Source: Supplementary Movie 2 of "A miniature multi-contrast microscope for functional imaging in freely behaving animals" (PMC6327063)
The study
The authors build a small 3D-printed microscope that images fluorescence, haemoglobin absorption and blood flow in the brains of awake rodents, and test it in several experiments.

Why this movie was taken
It is the calcium channel of a sound-stimulation experiment. An awake, head-fixed female tetO-GCaMPs×CaMKII-tTA mouse is imaged through a cranial window over the left auditory cortex under blue light (about 15 frames per second, 50 ms exposure). GCaMP reports neuronal calcium. Each epoch lasts 10 s, with a 300 ms, 4 kHz tone at 3 s. The data are the average of 30 epochs, resampled to 10 ms, smoothed over 1 s and shown as change relative to the 1-3 s pre-tone mean. Single panel, jet colours: dark blue low, red high. Playback is at real speed; no clock or scale bar is visible in the frames supplied. The 902 frames probably cover about 1-10 s of the epoch, but this is inferred. The microscope's full field is 3 × 3 mm; the exact scale here is unsure.

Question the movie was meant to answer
Does the calcium signal in this cortical area change around the tone, and if so when and where?

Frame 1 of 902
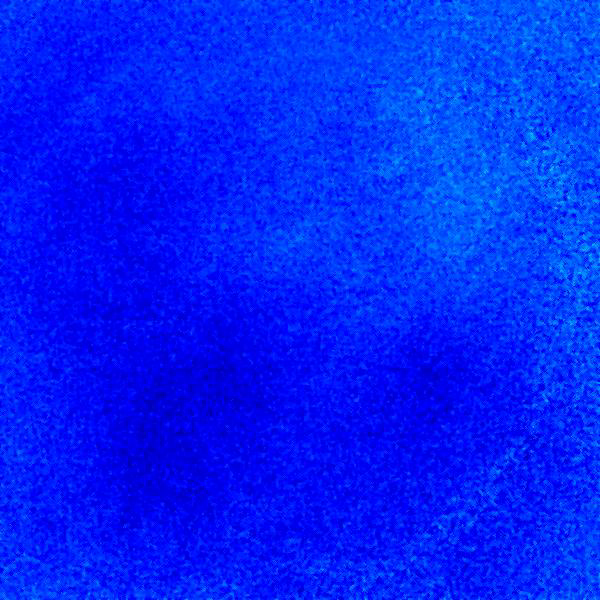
Excitatory neurons of the left auditory cortex are at a low, pre-tone level here: the relative GCaMP signal sits near the bottom of the scale across the window, with no discrete active focus. CaMKII-tTA drives the sensor mainly in these excitatory cells. When they fire, calcium enters through voltage-gated channels, and calcium-bound GCaMP fluoresces more strongly. At this scale each point pools many cell bodies, dendrites and axons, probably weighted toward superficial layers, so single neurons are not resolved.

Sound normally reaches this cortex from the cochlea through the brainstem, inferior colliculus and auditory thalamus. In other mouse work, neurons with similar preferred frequencies cluster into tonotopic maps, so a 4 kHz tone, low in the mouse's hearing range, could engage restricted patches. The experiment asks whether and where it does so.

If the movie begins at about 1 s, the tone is still about 2 s away. The broad, slightly higher region toward one side of the window therefore probably reflects residual spontaneous activity, arousal or movement left after averaging 30 epochs, rather than an evoked response. Haemoglobin absorption could also shape it, since blood volume alters both excitation and emitted light; the grainy window margin is probably noise.

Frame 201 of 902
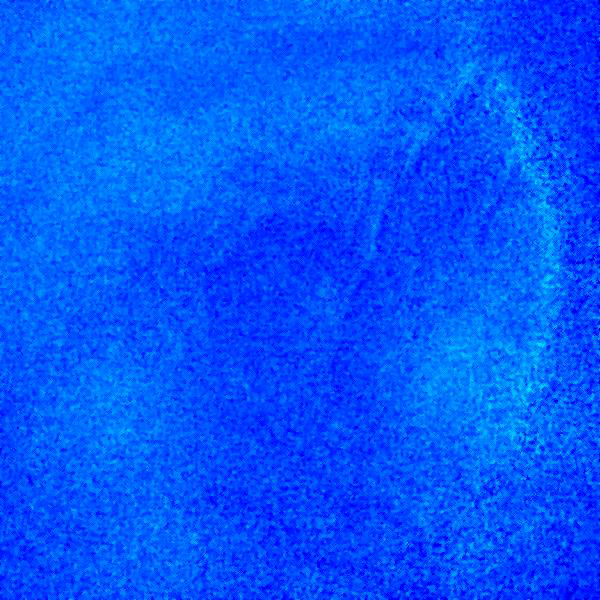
Calcium in the excitatory neurons has risen modestly over much of the window, but the rise is broad and still low on the scale, so it is not yet a clear tone response. The starting pattern has partly reversed: the neuropil that began slightly higher has dropped back, while the opposite side and a patch near the window's curved margin, both among the lowest areas at first, now read higher. Little of this had happened by a third of a second in; most came later.

If the timing is right, the tone is only just starting. Two explanations are likely: slow spontaneous or arousal-related activity drifting across the baseline period, which would look reversed because each point is scaled to its own 1-3 s mean, or the first evoked firing spread backward by the 1 s smoothing. The thin lines and bright arc probably mark vessel or window edges shifted by slight brain movement, or vessels changing calibre, rather than neuronal calcium.

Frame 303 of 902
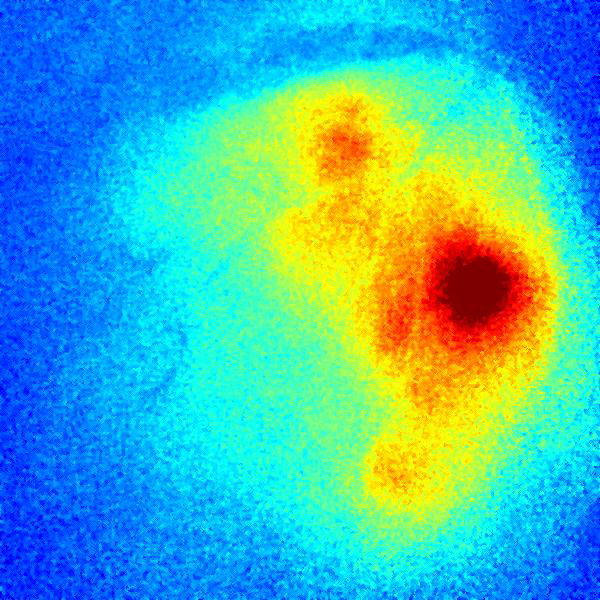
Excitatory neurons now give a strong, localised response that fits the 4 kHz tone. Calcium stays at its pre-tone level until about 0.15 s after the inferred tone onset, then climbs steadily. The strongest focus, near the window's curved margin, reaches the top of the scale by about 0.8 s, while weaker foci emerge beside it and toward two other edges of the window. They start rising almost together and stay in place, which suggests parallel thalamic drive to several low-frequency patches rather than one wave. In other mouse work, 5 kHz sounds activate separate patches in primary, anterior and secondary auditory fields (PMC3714279), but these foci cannot be assigned here.

The broad halo probably combines recurrent and horizontal excitation, weakly tuned neurons and scattered light. The saturated core's growth need not mean newly recruited cells. The 1 s smoothing and slow sensor kinetics can stretch a brief burst into this ramp, so it does not show sustained firing, and the start of the climb is not a measure of cortical latency.

Because the climb begins only after the tone, my earlier idea of evoked firing smeared backward is unlikely; baseline drift fits better.

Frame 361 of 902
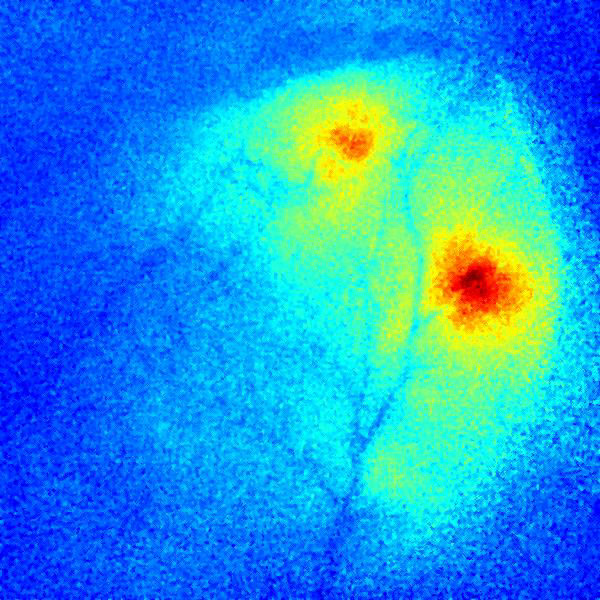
The neurons' calcium response peaks and then subsides: it grows slightly until about 1.1-1.2 s after the inferred tone onset, then falls, slowly at first and faster later. As the evoked burst ends, pumps and exchangers clear calcium and GCaMP dims, although the 1 s smoothing blurs the true time course. The foci shrink in place. The halo and the weaker patch farthest from the upper focus fade most, while the main and upper foci outlast them, as expected where the drive was strongest.

Meanwhile, branching surface vessels stand out as increasingly low lines, one branch reaching toward the main focus. Probably, active neurons and astrocytes have triggered arteriolar dilation, and the extra haemoglobin absorbs blue excitation and green emission. This would also hasten the apparent calcium decline nearby, though vessel movement could contribute.

One vessel runs between the main focus and its flanking patch, so I should not have treated them as clearly separate foci; they may be one active region divided by its shadow.

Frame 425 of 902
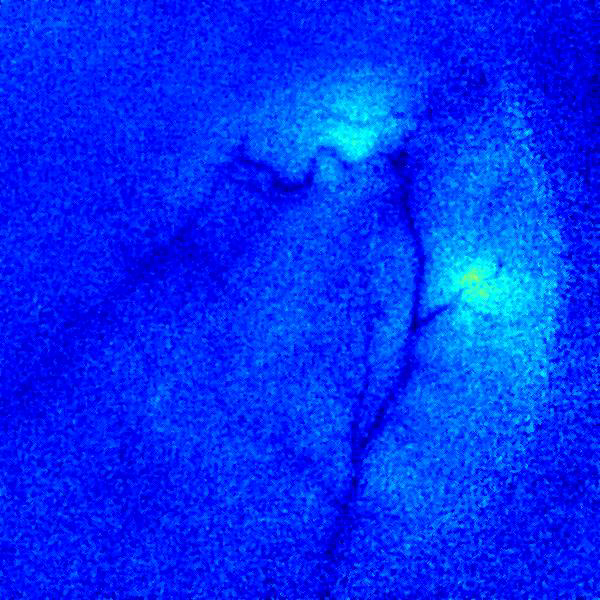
The excitatory neurons' calcium signal falls most of the way back toward pre-tone levels by roughly 2.2 s after the inferred tone onset, dropping quickly at first and then more slowly. Both main foci shrink without moving, so the response is dying out in place rather than spreading to new cortex. Calcium extrusion and slow GCaMP unbinding would produce such a decaying tail, stretched by the smoothing.

The surface vessels do the opposite: they keep deepening into sharp, fixed low lines, including a winding segment beneath the upper focus and a branch ending at the main one. This late growth, about when awake mouse arterioles usually dilate after a stimulus, strengthens the absorption explanation over movement. Their signal has probably dropped below baseline, which calcium clearance alone would not explain. The surrounding tissue is likely dimmed by blood too, so its decline overstates calcium loss.

The patch across the vessel has faded with the halo while the main focus persists, which weakens my suggestion of one region split by a shadow.

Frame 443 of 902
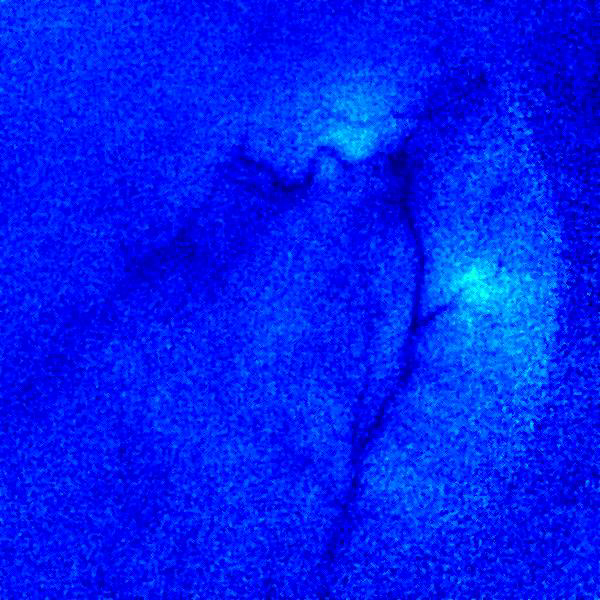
The excitatory neurons' calcium signal continues its smooth decay over roughly another 0.2 s, with no sign of renewed firing. Both foci dim in place, the upper one and its surroundings most, so the same tone-driven populations are returning toward baseline together. The halo around the main focus also falls, but it remains slightly raised out to the window margin.

The vessel network has stopped gaining contrast. The winding vessel, the long vessel and the side branch all dim a little further, but the tissue between them dims more, so every line stands out less than before. Around the upper end of the long vessel this makes the low look wider, and a low band emerges beyond it toward the window edge. In the study's companion blood-volume movie of the same tone, haemoglobin in these vessels has just passed its peak, close to 2 s after the tone. Fading calcium is therefore more likely than further filling to be exposing the low. In that movie these vessels gain more blood than the tissue beside them, while parallel neighbours gain less. Arteries with veins beside them are the likely explanation, so my attribution to arterioles is firmer.

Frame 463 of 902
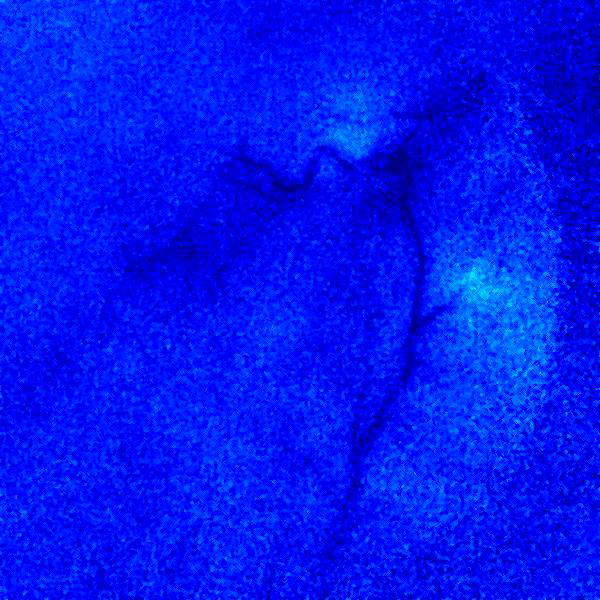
The excitatory neurons' calcium signal keeps fading over about another 0.2 s, to roughly 2.6 s after the inferred tone onset, with no second rise. The upper focus is now only slightly above its surroundings, while the main focus still holds a small raised core and a broad halo. Each keeps about a quarter to a third of the local contrast it had at 1.6 s, and both shrink where they are, so the response is dying out nearly in parallel rather than moving.

Blood now probably shapes the picture as much as calcium does. The low signal is no longer confined to sharp vessel lines: it spreads into the tissue around the upper end of the long vessel, along the band beyond it, and around the far end of the winding vessel. The study's companion blood-volume movie shows haemoglobin already falling at this time but still well above its pre-tone level, so no new filling is needed. Probably the calcium signal fades faster than blood leaves the smaller vessels, and the remaining absorption shows through, although reduced neuronal activity could also contribute. The blood excess is larger around the upper focus than around the main one, so its slightly faster fading need not mean its neurons cleared calcium sooner. The vessel lines lose contrast together.

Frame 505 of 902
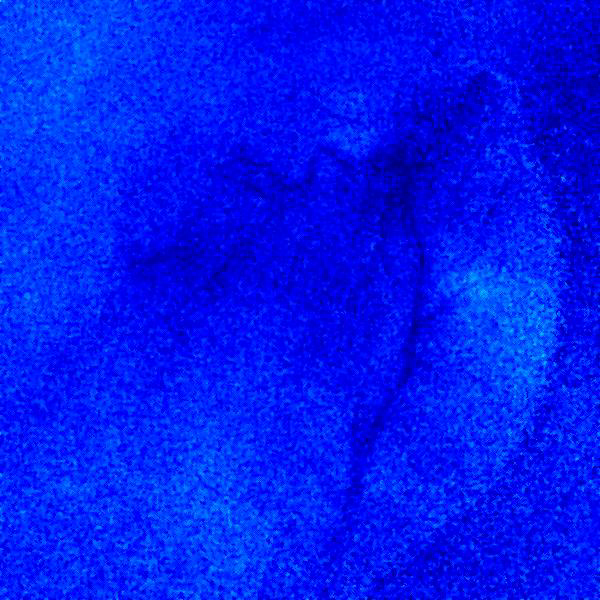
The excitatory neurons' tone response is nearly over, roughly 3 s after the inferred tone onset. The upper focus fades steadily to a faint remnant, and the main focus loses most of its core in place, leaving a broad, low halo toward the window margin. Residual calcium, slow sensor unbinding and uneven blood absorption could all sustain that halo.

The surface vessels recover together. The winding vessel, the long vessel and the side branch each lose roughly a third to two-fifths of their contrast, while a diffuse low spreads through the tissue between the winding and long vessels. In the study's companion blood-volume movie, haemoglobin drops quickly in both vessels and tissue over the same interval but has not reached its pre-tone level. The surface arteries are therefore probably narrowing again, and blood still leaving capillaries or veins may account for part of the diffuse low. Because that blood is decreasing while the low deepens, fading calcium, perhaps to below its pre-tone level, must also contribute.

Away from the foci, the far side of the window rises slowly and broadly. This is probably spontaneous or arousal-related activity, or local blood-volume loss, rather than a second tone response.

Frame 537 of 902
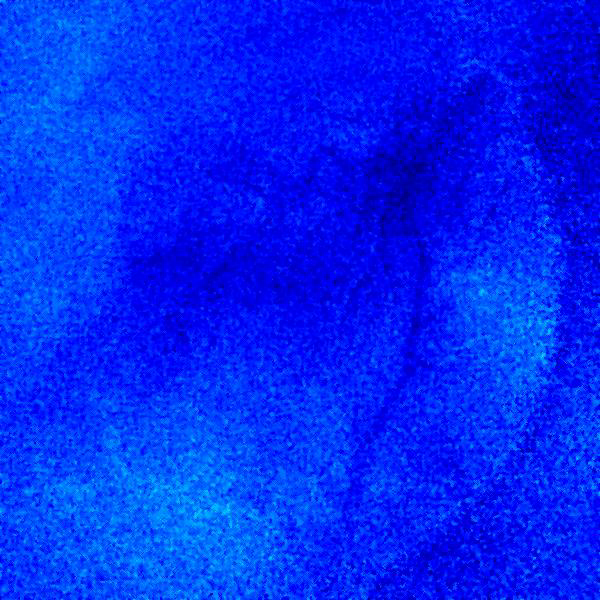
Excitatory tissue away from the strongest tone foci keeps rising about 3.4 s after the inferred tone onset, and the far-side region now matches what is left of the main focus. The rise is gradual and broad, and it comes far too late for a direct response to the tone's onset or offset. Probably, a slow arousal- or movement-related calcium rise survives averaging, or falling blood volume is letting more fluorescence out; this channel alone cannot separate them.

The upper focus has merged into its surroundings. The main focus loses its compact core, but its halo stops fading, perhaps because the same broad rise offsets the remaining calcium decay.

The surface vessels continue their slow, shared recovery: the winding vessel is hard to pick out and the long vessel is a faint, narrow line. Diffuse lows persist at its upper end and across the central tissue. The study's companion blood-volume movie still shows excess haemoglobin around the winding vessel, the upper focus and the long vessel's upper end, with less in the centre. Lingering blood therefore probably explains part of the low near those vessels, while reduced neuronal activity may matter more in the centre.

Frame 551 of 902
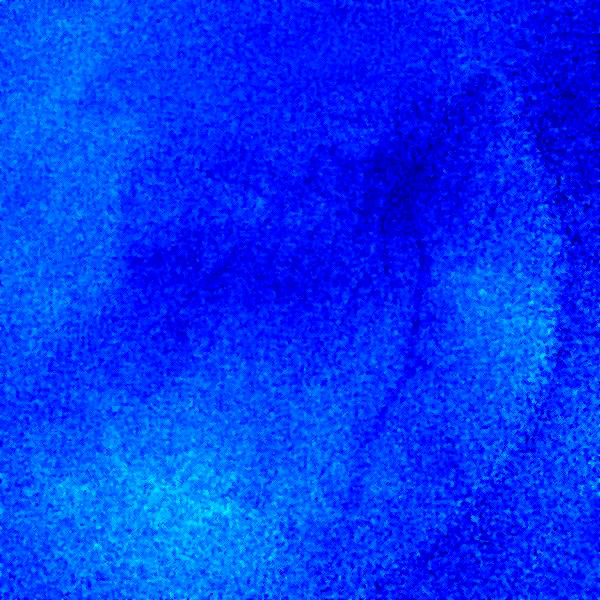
Excitatory tissue on the far side of the window continues its slow rise, about 3.5 s after the inferred tone onset, and now reads higher than what remains of the main tone focus. The rise stays centred on the same area, with no travelling front, while the band along the neighbouring edge and the central tissue lift slightly too. Such a shared gain suggests a widespread influence, probably arousal- or movement-related input or blood volume falling across the cortex. Its stronger far-side centre means that influence is not uniform, but does not show which source dominates.

The main focus's halo holds nearly steady, which still fits residual calcium decay being offset by the broad rise. The long vessel stays faint, and the diffuse low at its upper end persists while the central low becomes slightly shallower. That fits gradual loss of excess blood, though renewed neuronal activity could lift the same tissue.

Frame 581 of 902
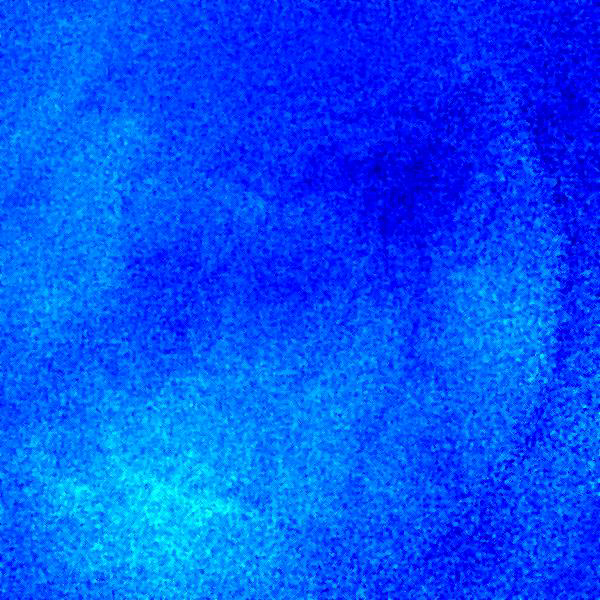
Excitatory tissue keeps gaining signal across most of the window, about 3.8 s after the inferred tone onset. The far-side region stays the strongest. Its rise is steady and keeps to the same broad area, while its flank extends through the tissue toward the main focus. Because intermediate tissue lifts together, this looks more like a shared gain than a front carrying activity across cortex.

Blood is probably still clearing: the long vessel's line almost disappears, and the central low fills in substantially. Haemoglobin loss can explain recovery in those places and may also feed the far-side peak. In the study's companion blood-volume movie, that region has slipped slightly below its pre-tone level, among the lowest in the window. The drop is small, and the two recordings may not come from the same epochs, so slow arousal- or movement-related neuronal activity may still contribute.

The main focus's halo holds its level but blends into rising surroundings, with no renewed compact tone response. The low at the long vessel's upper end persists, only slightly shallower, so recovery lags there. The blood-volume movie also keeps a clear excess at that place.

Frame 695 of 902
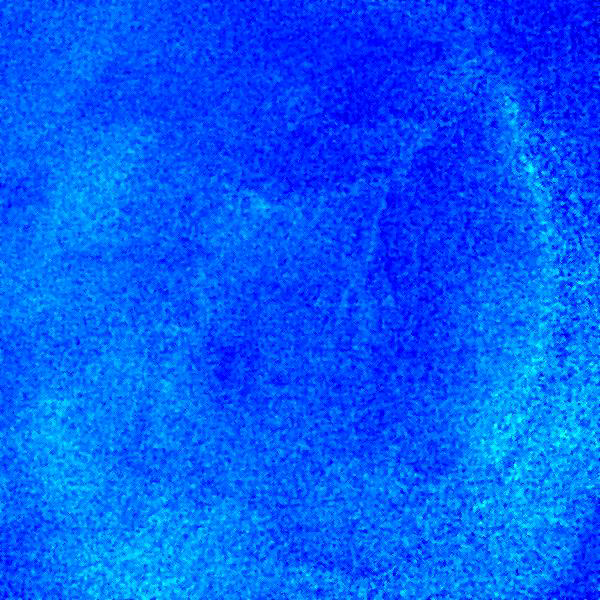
The slow, widespread rise in the excitatory tissue proves transient: the far-side region peaks about 4.2-4.4 s after the inferred tone onset, then falls almost to the level of its surroundings by about 4.9 s. The neighbouring edge and central tissue also rise and fall, which supports a shared influence such as arousal, movement or blood volume. The window margin on the old main focus's side peaks later, so that influence is not perfectly synchronous. No compact tone focus returns.

The low at the long vessel's upper end mostly fills in during the first half of this interval, as expected if excess blood drains. A faint high line then appears beside the long vessel. It follows the edge of a parallel neighbour, probably a vein because it gained less blood than its surroundings after the tone in the study's companion blood-volume movie. A low line runs along its other edge, and the window margin sharpens into a thin high arc. Such paired edges point to a slight sideways shift of the brain rather than a vessel narrowing. During the later dimming, the blood-volume movie shows haemoglobin rising again across the cortex, so returning blood probably contributes alongside any fall in calcium.

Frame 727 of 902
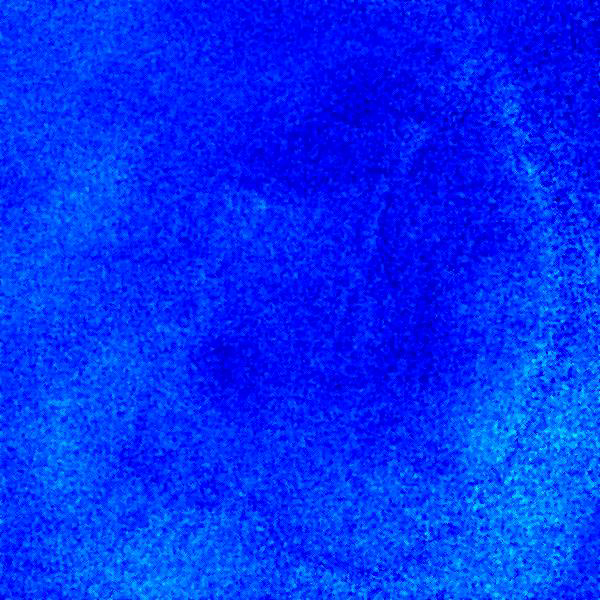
Excitatory tissue across nearly the whole window is still coming down from the late, widespread rise, about 5.3 s after the inferred tone onset. The fall is smooth and shared, with no travelling edge and no new tone focus. The far-side region fades into a weak, broad band, the central tissue sinks lowest, and the margin on the old main focus's side stays relatively high, in keeping with its later peak.

Falling calcium as an arousal- or movement-related input wanes could produce this. So could blood: haemoglobin stays close to its late high in the study's companion blood-volume movie, and the tissue around the long vessel's upper end dims again. However, no branching vessel lows emerge as they did after the tone, so renewed surface arteriole dilation is unlikely to be the main cause; diffuse capillary or venous filling remains possible.

The high line beside the long vessel and the arc at the window margin weaken together, as a small brain shift easing would produce, although the general dimming also lowers both.

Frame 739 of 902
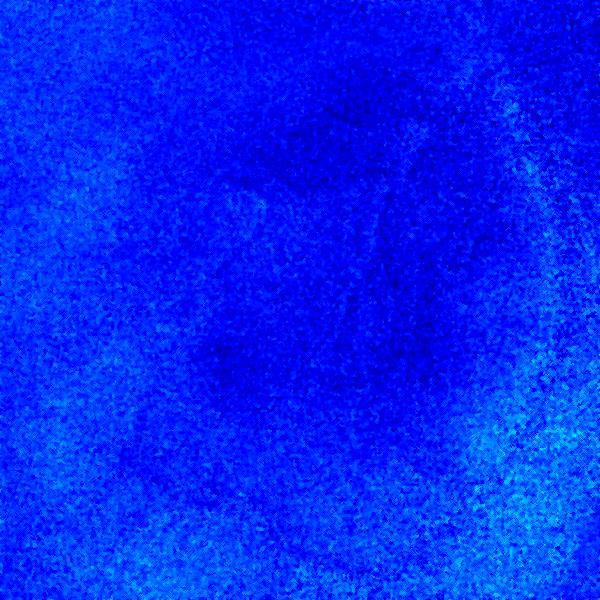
Excitatory tissue keeps dimming slightly about 5.4 s after the inferred tone onset, with no new tone focus. The interval lasts only about 0.1 s, much less than the 1 s smoothing, so only a small, gradual change could appear.

The decline is still broadly shared. The centre and the site of the old main focus lose most, while the tissue around the long vessel's upper end and the far-side band lose somewhat less, by similar amounts; only the outer margin nearly holds. A widespread fall in arousal-related calcium fits this, and so does blood lingering diffusely in the tissue. Still no branching vessel lows appear, so nothing here points to renewed surface arteriole dilation.

The high line beside the long vessel weakens only slightly, with the tissue around it, and so adds little to the choice between brain shift and vessel change.

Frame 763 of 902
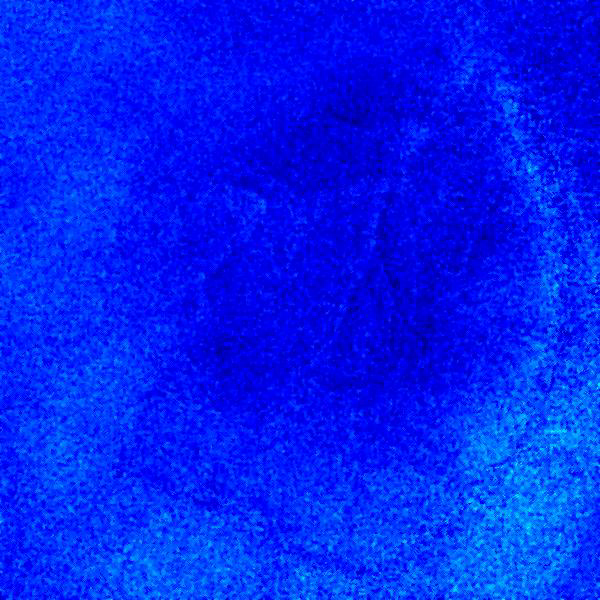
Excitatory tissue in the centre of the window and at the old main focus continues its slow loss of signal, about 5.6 s after the inferred tone onset, while the outer margin and the far-side region hold. No tone focus returns, so the tissue is still drifting after the late rise, through falling spontaneous or arousal-related calcium, lingering blood, or both.

Thin low lines gradually become visible beside the long vessel and fork, so my statement that no branching lows appear no longer holds. They are far fainter than after the tone, and they are not the vessels that darkened then. They follow parallel neighbours, probably veins, with a high line along one edge and a low line along the other. Paired opposite edges are what a small sideways brain shift produces, so movement is probably the larger cause. In the study's companion blood-volume movie, the arteries that filled after the tone now hold slightly less blood than the tissue around them, so renewed arterial filling is unlikely. The arc at the window margin weakens slightly rather than sharpening.

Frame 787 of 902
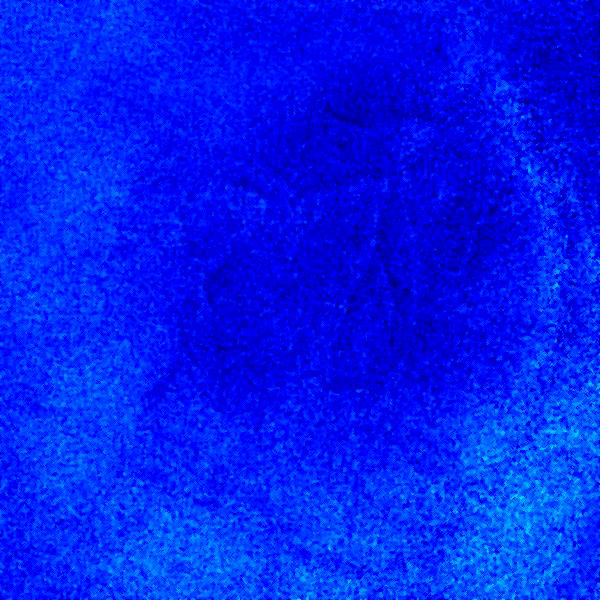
The excitatory tissue's slow decline is levelling off about 5.9 s after the inferred tone onset. The centre of the window stays low with little further loss, the site of the old main focus and its margin slip slightly, and the far-side band holds or gains a little. No tone focus returns. Whatever lowered the central signal, waning arousal-related calcium or diffuse blood, is probably near its floor. A 0.2 s interval under 1 s smoothing cannot show whether recovery has begun.

The vessels change subtly. The arc at the window margin weakens, but the forked low lines and the high edges beside them persist at about the same strength, so the brain shift has not clearly reversed. Short lows become slightly clearer near the long vessel's upper end and just below the winding vessel. They also follow vein-like neighbours with paired edges, and haemoglobin is falling at this time in the study's companion blood-volume movie, so vessel refilling is an unlikely explanation.

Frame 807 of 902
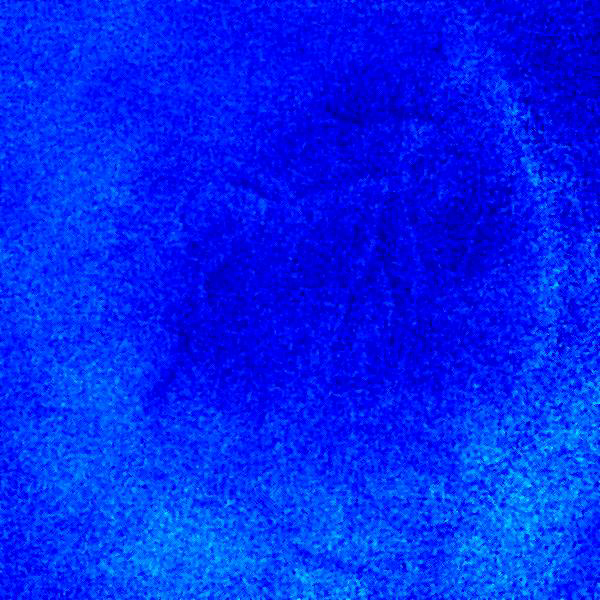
The excitatory tissue has stopped losing signal and begins a very slight, shared recovery about 6.1 s after the inferred tone onset. The far-side region lifts most, the centre of the window, the neighbouring edge and the old main focus's site lift a little, and the outer margin changes least. No compact focus returns, so this is not a new tone response. A small spontaneous or arousal-related calcium rise could lift the tissue, as could blood leaving it; haemoglobin falls across the cortex at this time in the study's companion blood-volume movie. The last interval was therefore probably near the floor of the decline, although so small a change under 1 s smoothing could still be residual noise.

The probable veins show opposite changes at their two edges. Thin high lines become slightly clearer beside the long vessel, next to forked low lines, while a low edge just below the winding vessel sharpens. A uniform change in filling would move both edges of a vessel the same way, so a small brain shift again looks more likely.

